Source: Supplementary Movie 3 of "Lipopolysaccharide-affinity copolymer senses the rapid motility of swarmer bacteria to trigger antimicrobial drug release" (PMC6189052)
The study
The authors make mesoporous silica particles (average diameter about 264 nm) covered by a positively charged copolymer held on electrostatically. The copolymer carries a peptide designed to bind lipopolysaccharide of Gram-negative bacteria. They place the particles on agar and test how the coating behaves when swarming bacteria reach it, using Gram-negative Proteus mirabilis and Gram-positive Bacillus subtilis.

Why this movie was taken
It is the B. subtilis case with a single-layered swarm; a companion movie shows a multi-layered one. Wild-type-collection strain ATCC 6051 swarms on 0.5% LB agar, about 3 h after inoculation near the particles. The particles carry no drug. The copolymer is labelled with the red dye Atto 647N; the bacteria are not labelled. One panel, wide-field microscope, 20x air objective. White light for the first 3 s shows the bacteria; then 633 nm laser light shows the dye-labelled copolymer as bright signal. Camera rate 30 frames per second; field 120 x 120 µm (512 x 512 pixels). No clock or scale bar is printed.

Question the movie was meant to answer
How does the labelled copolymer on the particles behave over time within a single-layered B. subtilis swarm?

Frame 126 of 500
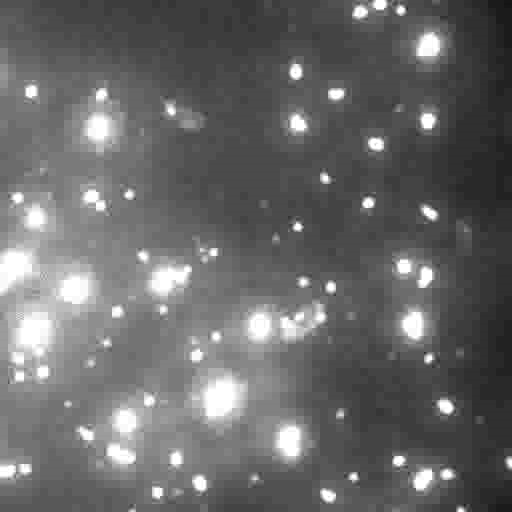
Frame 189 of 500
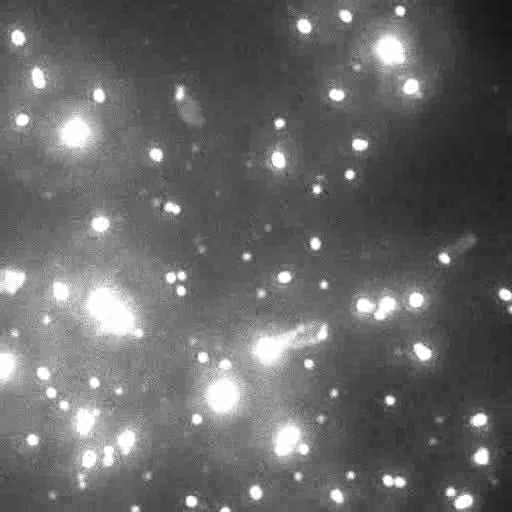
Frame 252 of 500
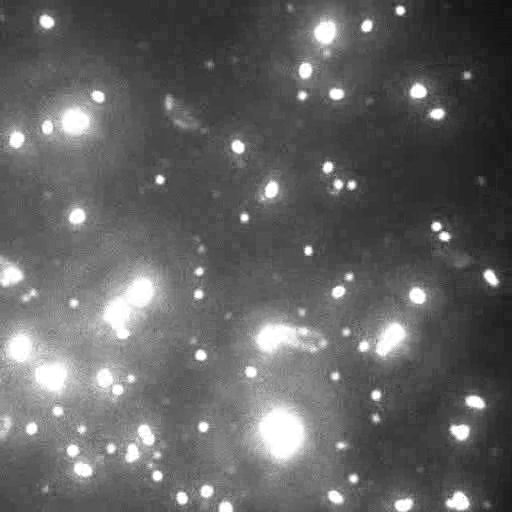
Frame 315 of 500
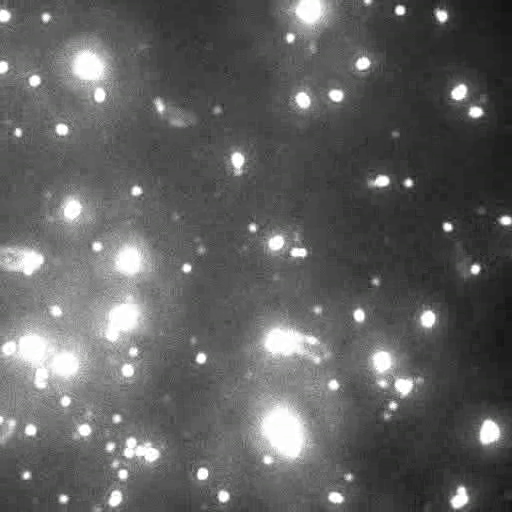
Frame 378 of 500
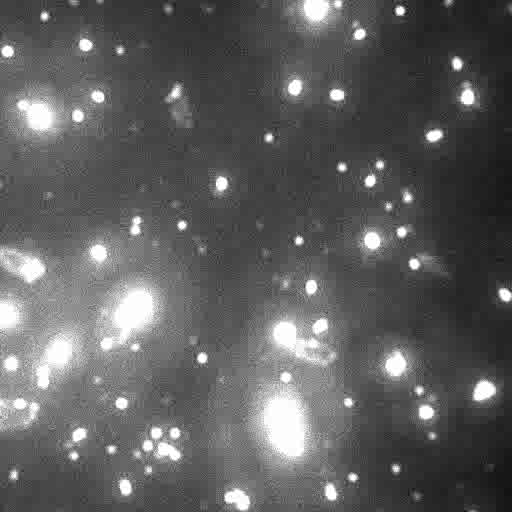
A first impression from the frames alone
A recurring class of hollow, bead-rimmed bodies, possibly rods glued into packs by the polycation. Seen: a curved group of beads at 126 becomes a closed, elongated outline by about 157-172 and stays closed. After leaving its cluster between 400 and 414, it turns without dissolving and looks narrower and more tapered by 457-500. At least two other bodies at the left edge share the dim interior, bright rim and bright deposit at one end, so this is a class rather than one piece of debris. Known: cationic polymers can flocculate bacteria, and B. subtilis walls carry anionic teichoic acids. Inference: a body about 13 x 5 µm could be several rods held side by side, with label caught at the pack margin. That would be Gram-positive capture without lipopolysaccharide and without coat release into the film. A rolled copolymer sheet or a flake of dried deposit fits equally well.

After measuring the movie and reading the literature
Lasting hollow dye-rimmed bodies in a bacterial swarm
In one movie, one measured body about 12 by 5 micrometres with a dye-bright edge turns in the swarm without falling apart, and two cut-off bodies look alike; whether they are dried polymer, coated debris or glued bacteria is untested.

Nothing in this movie tells what the bodies are made of: cells and dye are never seen together at one, and there is no cell-free deposit to compare.

What is seen is narrower than first written. When white light gives way to the red laser, only the dye on the silica coating remains. Among many round beads and clusters, one body near the middle is about 12.6 µm long and 5 µm wide, with two bright edges 3.3 µm apart, a partly dimmer interior and a filled tapered end. Tracked with a rotating template over frames 404-500, it turned by about 133 degrees while matching itself at 0.82-0.98, always better than its mirror image. It is a real, fairly stiff object. Of the other four, two look alike by eye but are cut by the frame edge, and two are only mottled patches.

Parts of the first reading fall. The body did not form from beads between 126 and 172; it was there already, under loose beads and coarse compression. It did not become tapered later. Its beads are not all fixed. A threshold segmentation gave a core brighter than the rim, because beads sit inside it; the profiles show the dim lane directly.

Are they glued bacteria? Rods measure 4.1 by 1.3 µm (n=52), so six to nine could fit. I could test two of five bodies in white light. At the upper-left one, which hardly moves, no lasting rod patch lies there just before the switch: 0.52-0.58 against 0.72-0.89 for a planted patch. At the central one a lasting patch is seen early (rank 97-98%) but fades to rank 18% nearest the switch, so it is undecided. The paper finds no measurable adhesion to lipoteichoic acid and a small charge shift, so some adsorption remains possible.

The preparation offers a simpler source: copolymer in two-fold mass excess over silica, washed, dropped on agar and dried. One irregular dye-bright flake rests on cell-free agar in Movie 1, but it is not hollow and, unlike these bodies, shows in white light. Movie 2 has one mottled piece. Clear repeats: 0 of 2 movies. I put coating flakes at 40%, coated debris at 30% and rod packs at 20%.

The source paper reports only that no streaks leave the particles. The nearest paper opened, on beads carried by a B. subtilis swarm, shows the transport but no such bodies in the passages read. What is left is a small sighting with probably ordinary causes; the same deposit on bare agar would settle most of it.

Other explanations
1. Foreign debris coated with the polycation (wall fragment from agar or extract, diatom-like shell, dust): about 30%. For: smooth tapered outline, stiff; an anionic or silica wall could take dye at its edge. Against: not visible in white light (weak, because the large silica clusters are not visible there either); no debris described; no paper found tying such shells to agar plates.
2. Pack of B. subtilis rods glued by polycation (reader's idea): about 20%, with or without capture by the coat. For: rods are 4.1 x 1.3 µm (n=52), so two or three abreast and three long would fit; the paper's zeta potential for B. subtilis goes from about -4 mV to slightly positive with copolymer, so some adsorbs; near the central body's place an unusually persistent white-light patch exists for frame pairs 20-50 and 50-80 (0.80, 0.77; rank 98, 97%). Against: that persistence falls to ranks 72, 67 and 18% for 60-90, 80-110 and 90-110, when the time match should be better; the upper-left body has no persistent rods. White-light tests: 2 of 5 bodies, 1 negative, 1 undecided, 3 not tested. Persistent rod patches also occur away from any body; no rod edges resolved inside; AFM shows no measurable copolymer-LTA adhesion.
3. Optical or compression artefact: under 5%. The pattern rotates with the body.
4. Other (for example a copolymer-surfactin skin or spore-case cluster): a few percent, untestable here.

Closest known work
Opened: PMC6189052 (source): same movie; weak but non-zero interaction with B. subtilis, no stripping; no hollow bodies. PMC4613199 (opened, passages): submicron fluorescent beads carried over a B. subtilis swarm; same kind of transport, no hollow bodies in the passages read.
Not opened, abstract or title only: PMC10491771, polyallylamine aggregates E. coli (polycation clumping, but Gram-negative, in bulk); PMC9200279, a few cells nucleate immobile clusters in a B. subtilis swarm (no polymer, no label); PMC5450592, cationic copolymer worms flocculate micrometre silica (supports polymer-silica rafts).
Left as new: only the sighting of 1 measured and 2 partly seen dye-rimmed bodies; no new mechanism is shown.

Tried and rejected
Time-averaged white light at each place: nothing recognisable, but the bright silica clusters are invisible too. Short-lag persistence test: body ranks 8-60% near the switch and 92-94% earlier, upper left 34-73%, no consistent signal. Longer lag with planted control: negative for the upper-left body, inconsistent for the central one. The planted control was a copied patch with added noise, easier than a real turning pack, and its lowest score (0.72) overlaps the field's top 1%. Threshold size and core/rim ratio: spoilt by halo and beads, and its ratio pointed the other way. Diatom idea: one search, no support. Not run: shape tracking of the other 4 bodies, white-light tests of 3 bodies.

